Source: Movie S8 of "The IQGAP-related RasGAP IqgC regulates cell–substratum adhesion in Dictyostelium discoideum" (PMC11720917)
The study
The authors use knockout strains, fluorescently tagged proteins, detachment and migration assays, and biochemistry in Dictyostelium discoideum amoebae to ask what IqgC does in attachment of cells to the surface beneath them.

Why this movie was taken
If S8, it is the wild-type half of a pair with iqgC-null cells, both expressing YFP-PaxB. PaxB (paxillin B) is an adaptor protein used as a marker for adhesion complexes. A vegetative cell migrates randomly on glass. TIRF microscopy (penetration depth set to 100 nm) shows the underside of the cell; yellow is the YFP-tagged protein. Single panel, one channel, one frame per second, clock in min:s from 00:00 to 04:58. Scale bar 10 µm.

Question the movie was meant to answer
How is the YFP-tagged protein distributed at the underside of the cell, and how does this distribution change over time as the cell moves?

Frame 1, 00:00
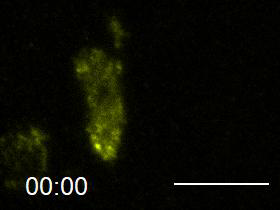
A Dictyostelium amoeba, probably a myosin VII-null cell, is holding onto glass through its ventral membrane, with the YFP-tagged protein, probably IqgC, spread along the contact and concentrated in a few small foci. From other work, these amoebae lack true integrins and grip through the integrin-like protein SibA, which talin couples to actin (PMC12686525). IqgC, a RasGAP, joins ventral foci about 4 s after paxillin B, needs paxillin B to do so, and probably stabilises foci, which typically last 1–2 min (PMC12871552). Talin A and myosin VII are also in its interactome, so the test here is whether IqgC still reaches foci without myosin VII. In this cell it does. Cells without myosin VII lack filopodia and adhere less well (PMC8352590), and the absence of thin spikes around this footprint fits.

The cell is elongated, its footprint about 12 µm long and 4 µm wide. The brightest foci, each well under a micrometre, cluster at one tapered end, with weaker ones at the corners of the opposite end. The diffuse signal between them probably reflects cytosolic or loosely cortical protein within TIRF range. A separate patch beyond the broader end may be a protrusion touching down, its connection arched above the evanescent field. A neighbour also adheres nearby. One frame cannot reveal which end leads, or whether the foci are growing or dissolving.

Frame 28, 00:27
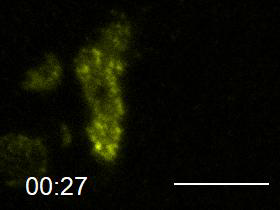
The cell is bringing new membrane into contact beyond its broader end while keeping its old contacts. The patch there widens within seconds and joins the main footprint by 00:27, supporting the earlier idea of a protrusion touching down. This extension carries mostly diffuse YFP signal with few faint foci, so close apposition seems to precede focus assembly. Actin polymerisation probably drives the spreading, though actin is unlabelled here.

The tapered end has not retracted. Its brightest focus stays in place for all 27 s, as expected for an anchor to the glass, and the corner foci at the broader end also persist while others brighten around them. The cell is therefore stretching more than translocating, and this end may become the rear.

A second contact appears beside the broader end by 00:09, fluctuates, then enlarges. It could be a competing pseudopod or part of another cell. The neighbour's small side extension loses its visible link to its footprint, probably by lifting off the glass in between.

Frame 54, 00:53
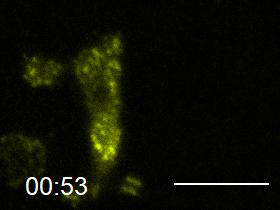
The cell is withdrawing part of its new protrusion and may be redirecting its effort to the opposite end. The outer membrane, which carried few foci, loses contact and its edge retreats about 1.5 µm by 00:40. The narrower lobe that remains gains distinct foci, as does the separate contact beside it, which spreads to about 22 µm² by 00:40 and then shrinks. This fits apposition preceding focus assembly. If the label is IqgC, however, a focus could exist before it lights up, because IqgC arrives after paxillin B in other work. Foci probably help stabilise a contact.

The tapered end holds its position, and its brightest focus has now stayed in place for 53 s. Nearby foci brighten late, while the middle of the footprint dims, probably as the membrane there lifts slightly. From about 00:40, faint signal spreads beyond this end and by 00:51 forms a thin stem pointing toward a small contact about 6 µm away, which has been on the glass since before 00:45. By 00:53 two short parallel streaks also touch down about 3 µm from this end. If these belong to this cell, my earlier suggestion that this end would become the rear is doubtful, though another cell could be arriving. The neighbour's small side contact shrinks to a dot and is gone by 00:53.

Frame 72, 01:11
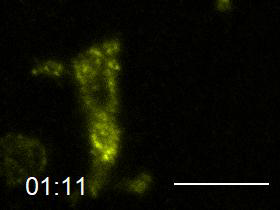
The cell is still dismantling contacts at its broader end while its tapered end stays anchored, so it remains stretched rather than moving. The separate contact beside the broader end shrinks, mostly after 01:02, from about 4 by 3 µm to a narrow strip. Its foci persist as the membrane around them lifts, including one at its outer tip. This qualifies my earlier idea: foci may delay peeling locally, but they do not save the contact. The narrow lobe also draws back by roughly half a micrometre, and the middle of the footprint becomes a clearer gap bordered by foci, probably because the membrane there arches up.

The tapered end's main foci stay put, but from about 01:04 a focus at the very tip rivals the one that had been brightest, about 1.5 µm away. This suggests that IqgC, if that is the label, changes its occupancy at fixed sites rather than the sites sliding. Beyond this end, the two streaks merge by 01:02 into a mostly diffuse patch that then shifts outward and dims. A faint stem also reaches past the anchor, consistent with this cell probing there, but the patch's ownership remains unproven. A bright contact also touches down from about 00:55, roughly 11 µm from the broader end, probably another cell's.

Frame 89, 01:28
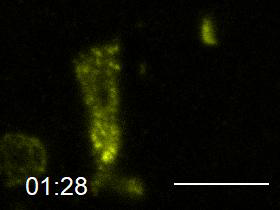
The cell has finished taking down its side contact at the broader end, so both of its remaining strongholds lie along its long axis. The contact peels from its outer tip inward: the tip focus fades by about 01:17, the inner foci follow, and nothing is left by 01:25. This inward order suggests a retracting pseudopod of this cell rather than part of another, and its foci only slowed the detachment.

The main body barely moves. The anchor at the tapered end has stayed in place for 88 s, while the row of foci along its flank weakens relative to it, probably as IqgC, if that is the label, leaves those sites. The gap in the middle narrows as membrane settles back toward the glass. The stem beyond the anchor fades, and the patch near it shifts slightly closer; its ownership is still unproven.

The distant contact moves in a step: by 01:13 a second one touches down about 2 µm nearer, still about 9 µm from this cell, and grows steadily to roughly 3 by 1.5 µm while the first fades and is gone by 01:25. It is bright but without distinct foci, as in earlier fresh contacts, and probably belongs to another cell that re-contacts the glass as it probes.

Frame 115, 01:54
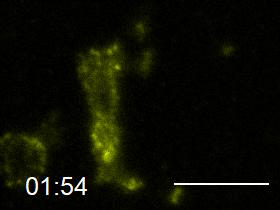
The cell is extending past its anchor and now bears on glass beyond it. The faint stem persists and then broadens, mostly after 01:41. By 01:54 a diffuse sheet of contact about 2.5 µm long joins the neighbouring patch, where a focus has brightened since about 01:37. This continuity makes it likely that the patch belongs to this cell. The anchor, fixed for 114 s, now lies inside the footprint rather than at its edge, so this end is probably advancing over a stationary adhesion. The broader end has not released, and one flank focus there also stays fixed.

Several small contacts form nearby. One beside the broader end grows until about 01:41, then becomes diffuse. The distant contact, which had no distinct foci, collapses by 01:45, and a small spot appears near it by 01:50. These are probably probing protrusions, but their ownership is unclear. The neighbour lays down a faint, focus-free apron from 01:41, while its interior dims relative to its rim, probably because the membrane there arches up.

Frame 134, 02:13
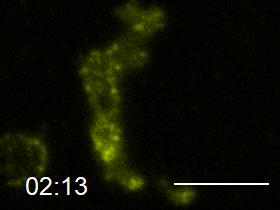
The cell is now advancing strongly from its broader end, adding contact faster than anywhere else. The small side contact there joins the main footprint through a diffuse sheet by about 02:04. The outer spot enlarges from about 02:07, becoming a lobed patch roughly 5 µm across with a continuous link to the cell by 02:13. These contacts, whose ownership was unclear, therefore probably belong to this cell, as a protrusion that touched down at separate points before the membrane between them settled.

The outer spot keeps its focus almost in place while diffuse membrane spreads past it. This qualifies my earlier sequence: a focus can precede broad spreading and perhaps serve as a foothold.

The anchor has held for 133 s and the opposite extension persists, though its sheet narrows, so the cell remains bipolar and my inference that the tapered end was taking the lead looks premature. The mid-body gap reopens between flank foci, probably as membrane arches up. Beyond the extension, another contact widens by 01:57, ownership unproven. The neighbour's apron fades.

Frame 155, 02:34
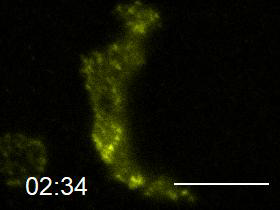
The cell is consolidating contact at both ends, so it stretches further between opposing protrusions without releasing either. Beyond the tapered end, diffuse membrane bridges to the outermost contact by about 02:24, also taking in a small contact that touched down nearby at 02:16–02:20. That outer contact therefore probably belongs to this cell, and this arm now reaches roughly 10 µm past the anchor. Its bright foci stay nearly fixed as the bridge fills in, supporting the foothold idea. The contact area is now about twice what it was at the start.

The anchor has held for 154 s, and foci there now form a V inside the footprint while diffuse membrane spreads along one flank. Their sharper appearance partly reflects recovery from a blurred moment at 02:16.

At the opposite end, the lobed patch gains several foci by 02:20, then narrows from about 5 to 4 µm across. Its outermost margin is partly outside the field from 02:16, so its full reach is unknown. The side contact loses its focus but stays attached as a diffuse sheet. Adding foci thus does not guarantee further spreading. Opposing protrusions probably hold the cell under tension, though force is not measured here.

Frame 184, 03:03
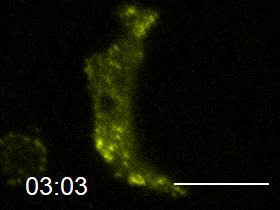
The cell has stopped lengthening and is filling in contact along the concave flank between its two arms, still anchored at both ends. Diffuse membrane settles about 1 µm outward along this side, gradually from about 02:39, probably as cortical tension straightens the bent edge or a broad protrusion spreads there. Small foci appear in this fresh sheet beside the anchor from about 02:53, again consistent with apposition preceding focus assembly.

The anchor's tip has held for 183 s, but the continuous limbs of its V resolve into separate foci. One on the outer flank brightens by 03:03 while the opposite limb weakens, suggesting uneven local gain and loss of IqgC, if that is the label, rather than sliding.

Both arms draw in modestly: the outer tip beyond the anchor recedes by nearly 1 µm, though its large inner focus stays fixed, and the opposite lobe narrows around brighter foci. Old corner foci at the broader end thin out as that edge retreats about 0.5 µm. The neighbour's interior dims further inside its persistent rim.

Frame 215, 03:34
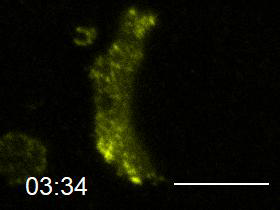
The cell is now giving up the arm beyond its anchor, taking contacts down from the outside in. The tip retreats slowly at first, and by 03:34 the arm has lost about 3 µm. Its outer foci last until about 03:24, then fade within ten seconds, again delaying detachment without preventing it. The large inner focus stays put but narrows, and a row of foci brightens between it and the anchor. The cell is probably reinforcing adhesions near its body as the outer ones dissolve. Diffuse membrane still fills the concave flank.

The anchor has held for 214 s as a compact cluster. At the opposite end, the neck behind the lobe widens while the old corner retreats slightly further.

One small contact beside the lobe appears by 03:08 and is gone by about 03:30, a failed probe; a tiny one near the neighbour also comes and goes after about 03:27. Another, on the other side of the lobe, touches down around 03:18 and opens into an incomplete ring about 2 µm across by 03:34. It may be a cup-shaped protrusion meeting glass by its rim, which would suit IqgC, a protein enriched on forming macropinocytic cups in other work (PMC10806400). Its ownership is unproven.

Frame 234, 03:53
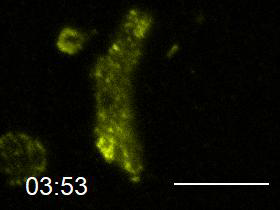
The cell keeps shortening its arm beyond the anchor, while membrane beside its other end probes new glass. The arm's outer wisp is gone by about 03:40, and the large inner focus then fades in place to a small spot, so even this long-lived foothold is being dismantled. The concave-flank sheet near it draws in by almost 1 µm, reversing part of the earlier spreading.

The anchor has held for 233 s, but from about 03:40 its compact cluster opens into a ring about 2 µm across. IqgC, if that is the label, has probably redistributed around a spot where membrane lifted, without release of the site.

The small ring beside the opposite arm fades into an irregular patch by 03:44. A new ring then forms about 1.5 µm farther out, brightening and widening to nearly 3 µm by 03:53. This looks like stepwise re-contact by a roaming protrusion, perhaps a cup, rather than sliding of a fixed adhesion. On the other side, a short streak touches down around 03:50. Ownership of both remains unproven.

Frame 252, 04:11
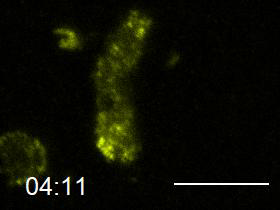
The cell has almost finished collapsing the arm beyond its anchor, leaving a blunt end with adhesion clusters at both corners. The arm loses about 2 µm, mostly between 03:56 and 04:05. The last spot of its old foothold fades by about 04:02, leaving at most a faint speck. The next focus inward brightens as the margin reaches it, then dissolves by 04:05, perhaps because IqgC, if that is the label, briefly accumulates under load before the site is released.

The anchor has held for 251 s, but its ring loses its inner side and becomes an arc of foci along the outer edge. Mid-body contact thins along the concave flank, probably as membrane lifts, while the opposite lobe stays put.

The roaming ring spreads and partly fills until about 04:02, then loses its outer margin and becomes a hook. A faint strand pointing toward this cell makes ownership likelier but does not prove it. The streak on the other side fades and reappears about 1 µm away, consistent with renewed probing.

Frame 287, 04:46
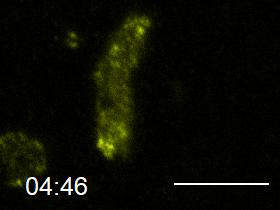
The cell is trimming its anchored end to one stronghold and abandoning its outlying contacts, so it compacts without travelling. The second corner cluster there holds until about 04:23, then fades in place by 04:34, and that margin retreats by almost 1 µm. The anchor, now held for 286 s, gathers its arc back into a compact cluster, although the flank foci just inward fade. Neighbouring adhesions under the same membrane thus have separate fates, suggesting local control of disassembly.

Diffuse membrane settles back along the mid-body's concave flank by about 04:23, making the footprint straighter and more even. The opposite lobe's tip draws in by about 0.5 µm, while its brightest focus stays put.

The roaming hook closes into a ring by 04:17, fills in, then shrinks from about 04:34 to two small foci by 04:46. Foci again outlast the surrounding apposed membrane, as in earlier retractions. The streak opposite shifts about 1 µm, then nearly vanishes after 04:34, another failed probe. Their ownership remains unproven.

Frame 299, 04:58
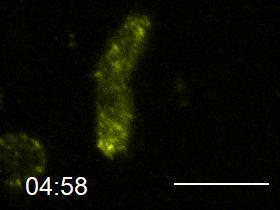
The cell ends the movie nearly stationary, still holding its two-ended grip while adhesions are remodelled within it. Its outline barely shifts, and the anchor site has now persisted for 298 s, but its internal pattern changes: the outermost corner focus weakens, mostly after 04:52, while a focus just inside it is brightest by 04:58. The anchor is therefore a group of foci 1–1.5 µm apart whose brightness shifts in turn. The corner focus still lies within about 0.5 µm of the one that was brightest at the start, so it has probably lasted throughout, while its share of IqgC, if that is the label, has varied. Replacement by a close neighbour cannot be excluded.

The two foci left from the roaming contact fade in place and are almost gone by 04:58, completing that detachment. On the other side, the probe I called failed touches down faintly again by 04:48, fades around 04:54, then returns as two specks, so probing there continues without consolidating.

Across the movie, outlying contacts turn over within seconds to minutes while the body stays attached. Foci are present throughout, so if this is the myosin VII-null cell, IqgC does not need myosin VII to reach them. Any change in their turnover cannot be judged without the wild-type cell.

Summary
A Dictyostelium amoeba, probably a myosin VII-null cell carrying YFP-IqgC, attaches by bringing membrane close to the glass, gathering adhesion proteins into foci there, and dismantling contacts elsewhere. This cell keeps one end attached throughout while its other contacts turn over. At 00:00 its footprint is about 12 µm long, with the brightest foci at the tapered end. A side contact at the broader end grows until 00:40 and peels off from tip to base by 01:25. From about 01:41 the cell extends past its anchor, and by 02:13 it also spreads strongly from the broader end. By 02:34 it is stretched over roughly 22 µm between opposing arms, with its contact area about doubled; one arm partly leaves the field. After about 03:08 it gives up the arm beyond the anchor, almost completely by 04:11, but keeps the opposite extension. It ends about 16 µm long, with one end nearly 4 µm forward and the anchored end still in place, so it has moved partway without releasing its rear. Actin and force are unlabelled, so what drives each step is inferred.

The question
The movie largely answers this for one cell. The YFP-tagged protein forms a diffuse ventral signal plus submicrometre foci, concentrated at the anchored end and at corners, flanks and protrusion footholds (00:00, 01:11, 02:34). Over time, fresh contacts are often diffuse first and gain foci later, though some footholds had foci before the membrane spread. Foci brighten, dim or vanish largely in place as the margin moves (03:24–04:11); many can be followed for over 2 min while shifting by only about half a micrometre or less. TIRF signal also depends on membrane height, so diffuse changes need not mean protein recruitment. The file carries no label, but its place in the series and the lack of filopodia, which the YFP-PaxB cells of the same paper show, point to YFP-IqgC in a myosin VII-null cell. If so, IqgC reaches foci without myosin VII, whereas in other work it is missing from foci without paxillin B (PMC12871552). Whether turnover is altered needs the wild-type YFP-IqgC cell.

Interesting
1. One adhesion site lasts 298 s, with at least one focus holding its place to within about 0.5 µm while brightness shifts among neighbours 1–1.5 µm apart. Ventral foci usually last 1–2 min (PMC12871552). It may be an unusually durable anchor that holds back the rear. I am confident of the site's persistence, less so that each focus is one lasting structure, and whether loss of myosin VII contributes is a guess. FRAP and single-focus tracking in wild-type and mutant cells would test it.

2. A roaming contact forms rings, nearly 3 µm wide at 03:53, then leaves foci by 04:46. It could be a cup touching glass by its rim, perhaps macropinocytic, or a contact from another cell. IqgC is enriched on forming macropinosomes in other work (PMC10806400), which makes a cup plausible. I am unsure. Confocal stacks with an actin or PIP3 marker and fluid-phase dextran would help.

3. Foci outlast the membrane around them during retraction, and neighbouring foci have different fates (01:11–01:25, 04:23–04:46). Disassembly may be controlled locally, by load or signalling. The order is moderately certain; the cause is a guess. TIRF combined with interference reflection and traction microscopy could separate loss of protein from lifting.

